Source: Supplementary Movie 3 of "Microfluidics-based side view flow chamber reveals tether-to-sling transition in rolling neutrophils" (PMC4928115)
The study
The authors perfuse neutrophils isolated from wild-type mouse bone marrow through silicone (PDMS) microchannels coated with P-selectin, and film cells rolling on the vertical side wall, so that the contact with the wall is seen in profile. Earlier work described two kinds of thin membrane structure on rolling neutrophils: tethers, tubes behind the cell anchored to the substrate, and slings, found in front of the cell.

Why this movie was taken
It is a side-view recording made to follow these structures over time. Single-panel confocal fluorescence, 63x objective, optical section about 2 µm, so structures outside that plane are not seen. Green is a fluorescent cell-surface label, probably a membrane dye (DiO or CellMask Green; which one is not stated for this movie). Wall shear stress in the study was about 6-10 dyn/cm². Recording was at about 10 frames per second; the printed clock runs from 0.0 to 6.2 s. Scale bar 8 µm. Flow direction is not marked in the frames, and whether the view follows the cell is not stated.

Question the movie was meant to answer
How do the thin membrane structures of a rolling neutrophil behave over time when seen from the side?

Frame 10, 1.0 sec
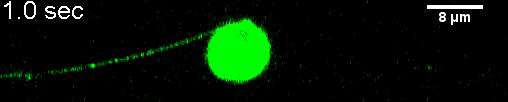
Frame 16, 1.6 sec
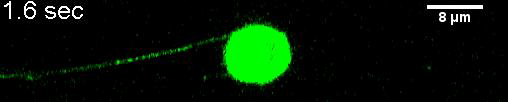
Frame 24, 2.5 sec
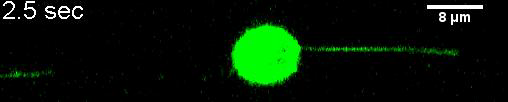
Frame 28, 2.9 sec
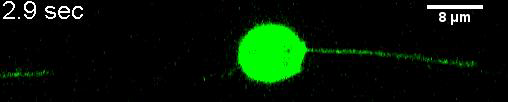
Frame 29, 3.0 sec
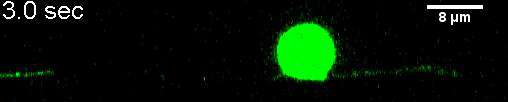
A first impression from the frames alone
One surface feature may serve in turn as sling root, wall contact and rear-tether root during nearly one full revolution. The notes treat the bump (1.0-1.6 s), sling root (1.7-3.0 s), base point (3.1-4.2 s), lower-rear corner (4.4-4.7 s), strand root (4.9-5.0 s) and late upper bump (5.5-6.2 s) mostly as separate features. By eye, their angles about the cell centre form one nearly continuous clockwise sequence: roughly 77° (top) at 1.0 s, 31° at 1.6 s, 12° at 1.7 s, near 0° at 2.9 s, -50° at 3.0 s, about -80 to -90° at 3.9-4.2 s, rear at 4.7-4.9 s, and back near the top by 6.2 s. The label-poor patch lies under a top bump at both 1.0 and 6.2 s. The total turn, about 340°, is close to the body's advance of roughly 24 µm divided by its radius. Inference: one membrane site, perhaps locally weakly attached to the cortex or rich in PSGL-1, is reused for adhesion on each turn. If sites are reused, tether sites are not drawn at random from microvilli.

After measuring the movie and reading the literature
Sling root bump followed through nearly one turn
In one white blood cell rolling along a wall, the small bump from which its front membrane thread hangs can probably be followed for nearly one turn, although it is barely measurable under the cell, and a new rear thread seen later does not start from that bump.

First the limits. This is one cell, one movie and one incomplete turn; no other movie of the paper can test it. The bump is barely measurable in the nine frames when it should lie under the cell, and the cell turns about 10-15% more than its measured advance allows. Cause was not tested.

A rolling neutrophil drags tethers behind it; a tether that lets go can flip forward as a sling. The first reader proposed that one bump served as sling root, wall contact and rear-tether root during one turn.

I unwrapped the outline into angle against time. Bump A goes from 72° at frame 10 to the front, where the sling hangs from it in frames 17-28, to -57° after the 35-pixel jump, then to -132°, -180° and 96° at frame 59: 336° in all, above 1 pixel in 41 of 50 frames. After removing wall movement, the advance predicts 275°. Turned back at 1.1 times that, outline and dim patch agree at 72° and 69°, and the strongest peak of the base period is at 75°. Randomly rotated time blocks, with the gain refitted, do as well in under 2% of trials. But A drifts off the line in frames 56-59, and forward peak-following loses it there. One bump through the turn is probable, not shown.

The stronger claim fails in part. A second bump, B, is separate from A in 31 of 33 frames away from the base, 33-60° ahead. The rear strand of frames 41-46 lies 28-50° from A in 6 of 6 frames, so it does not leave there. It lies within 6° of B in four frames but departs in two, so an off-plane root is equally likely. A short strand reaches A only in frames 47-48. The simplest account, inferred, is the laid-down sling now behind the cell; no special site is needed.

The paper's Fig 4A comes from this movie and Fig 3B already says that the sling neck rotates with the cell toward the wall. A review states that slings bear load again, and HL-60 adhesion repeats each turn. The 2012 sling paper could not be opened; Fig 1 and the supplement images were not viewed.

What is left as new is small: in one cell, a sling neck probably stays recognisable on to the rear and the top, with a second bump nearby. Whether roots recur more than chance needs several turns, unsaturated volumes and labels.

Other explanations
(1) Reader's version: one site is sling root, base point and rear-tether root throughout. For: A path, f47-48 strand (2 frames). Against: strand and A 28-50° apart in 6 of 6 frames f41-46, meeting the reader's own kind of refuting condition. 0.1 for f41-46; about 0.5 that A carries the f47-48 strand.
(2) Different bumps matched across the hidden base. For: 3-6 peaks per frame, 0 of 9 base frames above 1 px, gain fitted and above 1. Against: outline and dark phase agree, mid-block peak at 75°, p=0.017. 0.2.
(3) Display or compression artefact. About 75% of cell pixels are at least 250, so the dim patch is a shallow dip of uncertain meaning; but outline bumps sweep with rotation. 0.05.
(4) Bumps fixed in the laboratory frame by rear pull. True of the rear residual near -140 to -160°; not of A, which sweeps. 0.05.
(5) The f41-46 strand roots off-plane, at neither A nor B. For: perpendicular distance 0.67-0.81 R, so not tangent, and its exit departs from B by 8-17° in f45-46. 0.45.

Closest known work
Nearest: PMC4928115 (source, opened): sling neck rotates with the cell to the wall; what is left as new is only its probable persistence on to the rear and top, plus a second bump, in one cell. PMC5349612 (opened, passages): HL-60 adhesion is patchy and repeats each turn, 51 of 63 footprints periodic; no tether or sling roots imaged, different cells. PMC8230032 (opened, passages; review): detached tethers rotate with the cell, become slings and bear load again; no root followed over a turn in the passages read. PMC8280113 (opened, passages): KG1a cells; several PSGL-1 at tethering points, tethers merge; no turn-by-turn root identity in the passages read. Sundd 2012 slings paper (PMC3433404): tried, not in the open collection, unread, and may hold closer observations.

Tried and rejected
Near-wall-only wall tracking: agreed with the full version at most steps f38-49 but failed at 46->47 (r=0.18) and 57->58. Forward following of B merged into A at f17; backward following lost B at the base, so B is not tracked through it. No rotation, reverse and double-speed rotation: lower fit (1.85 falls to 0.74, 1.01, 0.62), though double speed keeps outline correlation 0.37. Movie 4 outline run stopped after frame 16 on non-finite contours, and it is bottom view, so no rotation control exists. Reading a visible tether exit as its root: rejected, the long tether's exit stays at 145-149° while the body turns; the same caution applies to B and the later strand.

